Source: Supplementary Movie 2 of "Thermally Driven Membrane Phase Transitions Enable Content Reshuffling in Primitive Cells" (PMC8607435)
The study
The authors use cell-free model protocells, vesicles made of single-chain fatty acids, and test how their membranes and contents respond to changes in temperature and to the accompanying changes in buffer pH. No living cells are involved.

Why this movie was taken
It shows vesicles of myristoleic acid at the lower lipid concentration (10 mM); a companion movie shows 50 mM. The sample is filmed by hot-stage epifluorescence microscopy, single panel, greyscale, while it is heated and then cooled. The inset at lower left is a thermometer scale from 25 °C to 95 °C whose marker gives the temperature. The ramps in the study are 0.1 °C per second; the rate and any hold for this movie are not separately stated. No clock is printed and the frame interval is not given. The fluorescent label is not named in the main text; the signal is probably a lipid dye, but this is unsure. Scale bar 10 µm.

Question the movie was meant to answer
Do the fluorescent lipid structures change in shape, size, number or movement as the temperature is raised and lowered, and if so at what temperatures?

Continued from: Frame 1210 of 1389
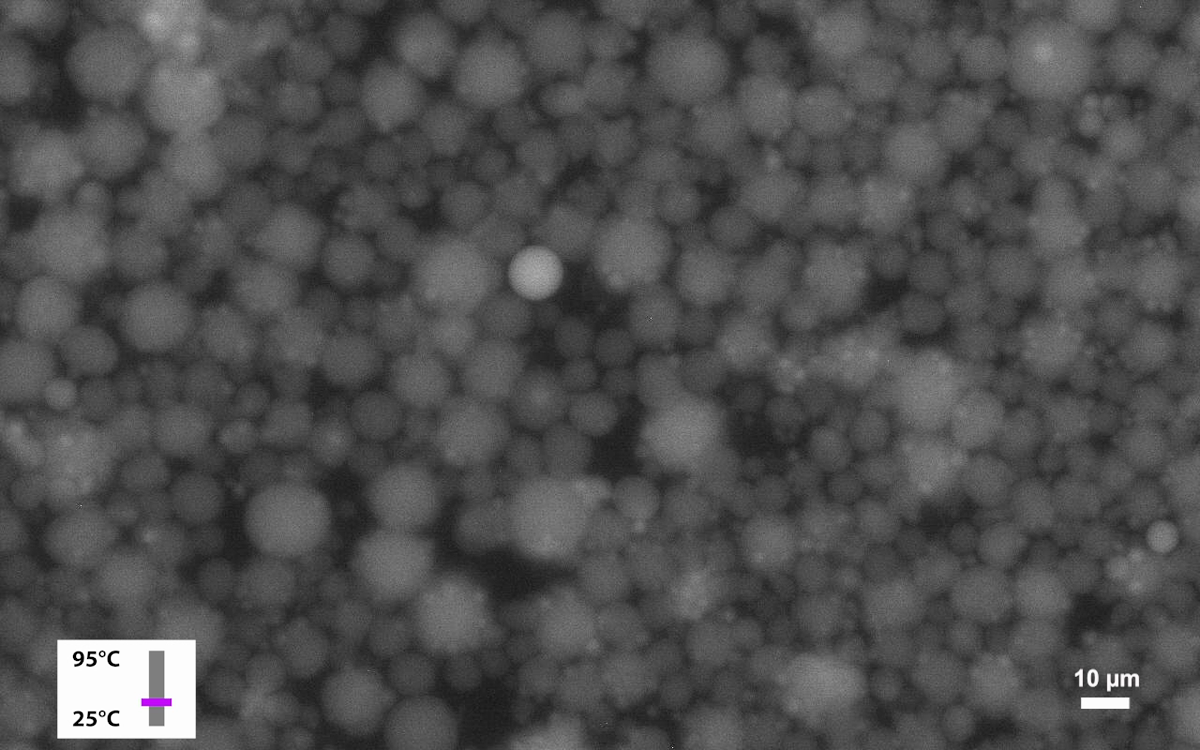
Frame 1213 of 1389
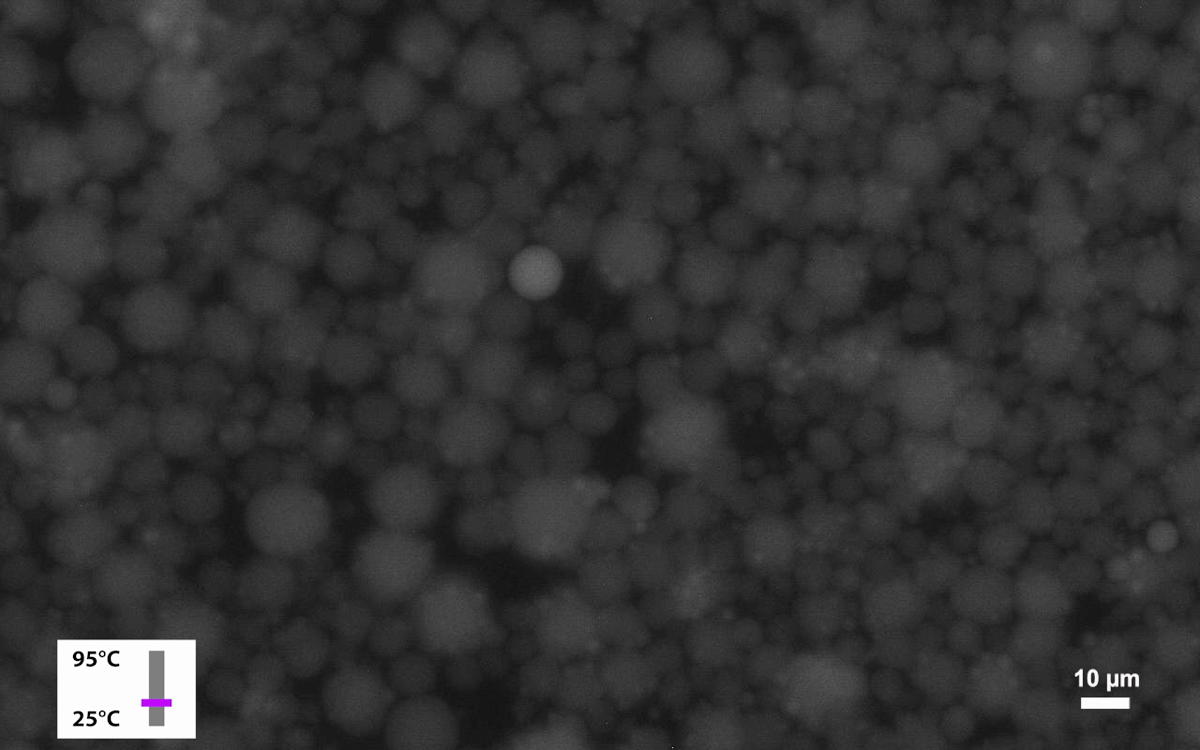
Myristoleic acid assemblies do not visibly change over these few frames, with the marker still at about 45–46 °C. The dilute, filled bodies keep their positions, sizes and smooth outlines, and the two large ones touching at lower left remain unfused. The central, probably oil-rich sphere stays at about 11 µm and the smaller one near the right edge also persists, so both states still coexist.

Both populations dim together by about 40%, abruptly and across the whole field, while their edges stay about as sharp. Lipid dissolution or conversion should alter outlines or proceed unevenly, as the earlier loss of bright spheres did, and slight cooling would normally not quench a dye. A change in illumination or exposure is therefore the likely cause. From here, brightness can report lipid or dye redistribution only relative to neighbouring bodies, and the central sphere still clearly outshines its surroundings.

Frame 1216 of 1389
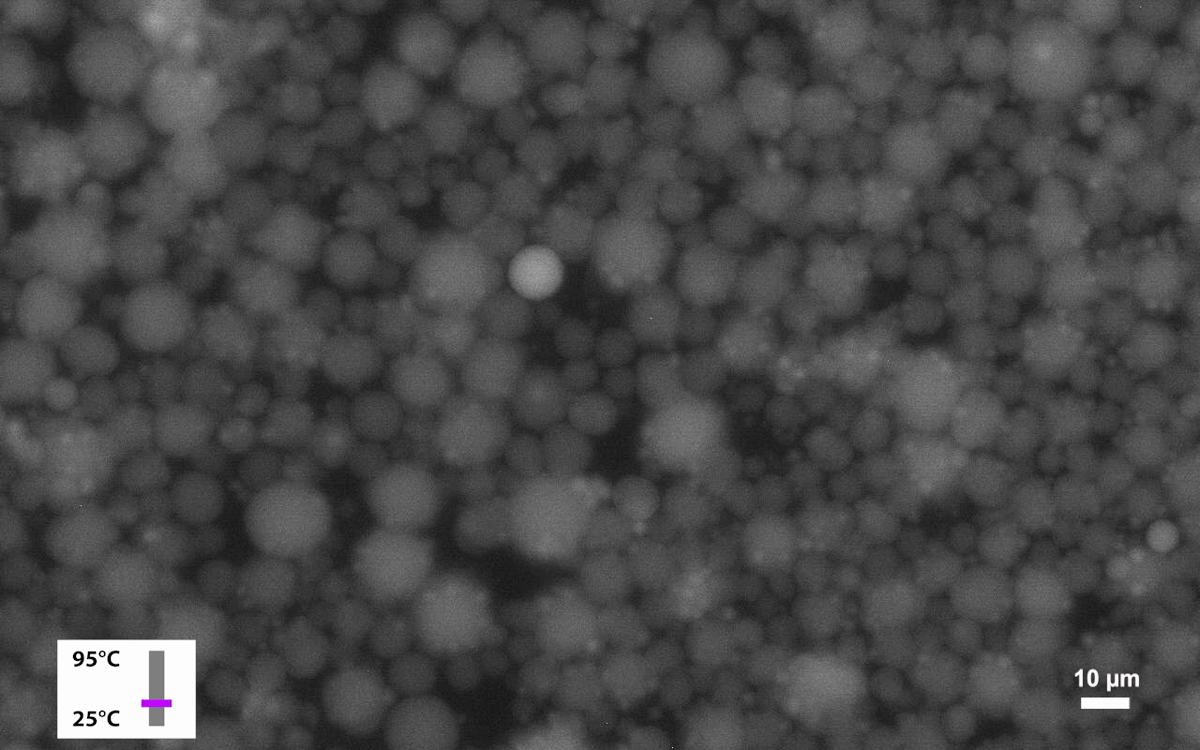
Myristoleic acid assemblies show no visible remodelling over these few frames at about 45 °C. The dilute, filled bodies keep their positions, sizes and rimless outlines, and the two large ones touching at lower left still share a contact without fusing. The bright, probably oil-rich spheres near the centre (about 11 µm) and the right edge (about 6–7 µm) also persist, so the two states still coexist.

The whole population brightens again, oil-rich and dilute bodies together, without matching growth or movement. Lipid that had dissolved or changed phase would be unlikely to return to the same bodies in the same places so quickly, so this recovery strengthens the previous note's view that illumination or exposure changed. Conversion between the states is therefore too slow to see over this interval, and the unfused contact fits the interfacial barrier, perhaps headgroup repulsion, proposed earlier.

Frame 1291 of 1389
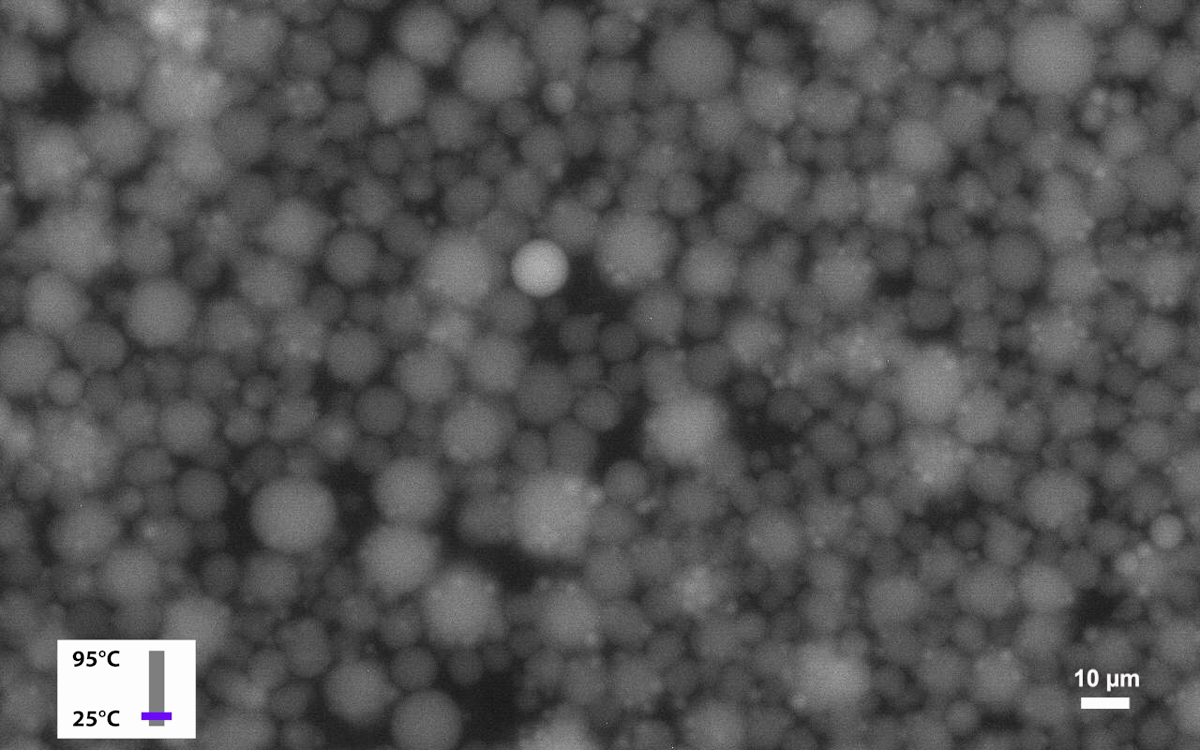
Myristoleic acid bodies keep equilibrating slowly as the sample cools from about 45 to 32 °C, and the bright, probably oil-rich state keeps losing ground. The small bright core overlying the large disc near the upper right fades out by roughly 40 °C while the disc stays clear, suggesting that its lipid or dye is absorbed. The sphere near the right edge stays about 6–7 µm but loses contrast against brightening neighbours, as hydration or dye exchange would predict. The central sphere holds at about 11 µm and loses only a little contrast, so conversion remains uneven and may be limited by transport.

Just below centre, a faint body loses a brighter core and widens slightly to about 12–13 µm by roughly 41 °C. Absorption of that core would explain both changes; coalescence with a neighbour is possible, although no join is seen. The touching pair at lower left remains unfused.

The gradual overall brightening could reflect less thermal quenching or a detection change. Filled, rimless bodies still dominate, so the starting assemblies have not visibly returned.

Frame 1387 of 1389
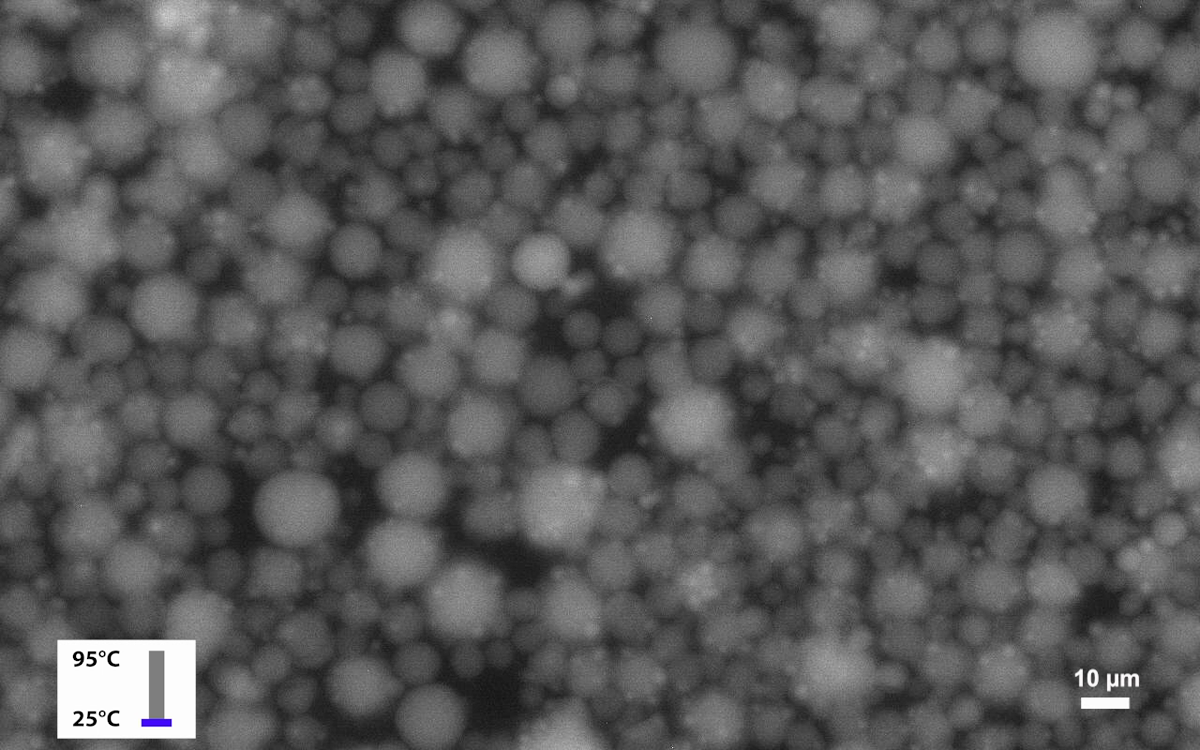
The last bright, probably oil-rich myristoleic acid sphere now starts converting too, as the sample cools from about 32 °C to 25 °C and is then held there. The central sphere stays about 11–12 µm across, but its signal falls from about three to about 2.4 times that of its dilute surroundings, faster than before. During the hold its outline becomes slightly uneven and one side flattens, and a small irregular lobe then appears at its edge, extends about 3–4 µm into the dark gap and persists. The sphere dims as the lobe emerges. Water entering the oil as its acid ionises could drive bilayers or hydrated lipid out from the surface, although a small neighbour arriving from another depth could look similar. The smaller sphere near the right edge now barely outshines its surroundings.

A faint body below the central sphere also becomes irregular and ends with a hint of a rim, possibly a membrane. Most bodies remain filled and separate, including the touching pair at lower left. Returning to 25 °C has therefore not restored the sparse starting assemblies within this movie, which suggests slow relaxation or lasting hysteresis.

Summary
Myristoleic acid assembles without proteins. From other work, its headgroup ionisation helps select bilayers, oil or micelles, and heating shifts that balance directly and through buffer pH. Here, sparse particles, probably including multilamellar vesicles, mostly kept their shapes from 25 to about 60 °C (frames 1 to roughly 200) while drifting. Elongated bodies became commoner from about 62 °C (by frame 259), and rods, short tubes and bead clusters peaked at 76–80 °C (by frame 319). Between about 81 and 85 °C compact spheres replaced them, probably oil-rich droplets, and more spheres then came into focus (by frame 397). During the 95 °C hold, small droplets crowded the focal plane (by frame 574) and slowly coarsened (frames 691–865). Cooling enlarged and merged them sharply at 87–82 °C (by frame 1039). At 69–67 °C most became broad, dilute, filled bodies (by frame 1096), probably hydrated lipid, a sponge-like phase or dense multilamellar vesicles. A few bright spheres persisted, and shrank or faded unevenly down to 25 °C (frames 1135–1387), where packed bodies, not the sparse starting particles, remained. The frame interval is not given. The marker moves evenly at about 0.18 °C per frame; if the study's 0.1 °C per second applies, a frame is about 1.8 s and the hold about 15 minutes.

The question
Yes: shape and size change with temperature, and the movie answers this well. The share of elongated bodies is near 10% up to 60 °C, about 18% at 62–72 °C and about 37% at 77–80 °C, then falls to 3% by 86 °C (frames 259–397). On cooling, droplet number halves and median diameter grows by half at 87–82 °C, and the dilute state forms at 69–67 °C (frames 1039–1096). Movement is weak evidence: the common drift ends with an abrupt whole-field jump early in the hold, so it is probably partly stage motion or flow. Number on heating is also weak: many spheres near 95 °C arrive from other depths, and arrival, refocusing and formation of small droplets cannot be separated. Cooling does not restore the starting view (frames 1 and 1387). The companion 50 mM movie shows the same order on heating, rods and then spheres, but its droplets become much larger. Phase identity and pH were not measured here.

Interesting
First, the response is path-dependent: spheres form at 81–85 °C on heating, but most become dilute 12–16 °C lower on cooling. This could reflect a nucleation barrier or slow hydration. I am fairly sure of the asymmetry, less of its cause. In the 50 mM movie the larger droplets stay compact until late in cooling and then grow striated, ragged edges, so droplet size or concentration may matter. Slower ramps, repeated cycles and X-ray scattering with in-situ pH would test it.

Second, bright spheres convert unevenly. One right of centre shrinks from about 8 to under 3 µm between 65 and 50 °C, while another about 11 µm across keeps its size and sheds a small lobe only at 25 °C. Composition or slow water entry may matter, since size alone does not predict survival. I am moderately sure of this. Raman imaging, a water-soluble dye and confocal stacks would separate hydration from dye exchange.

Third, some touching bodies stay unfused, notably the lower-left pair from about 63 to 25 °C, while others probably merge. Headgroup repulsion could limit mixing of protocell contents. Persistence is clear, the mechanism a guess. Varying salt and pH, and mixing two dye-labelled populations, would test it.

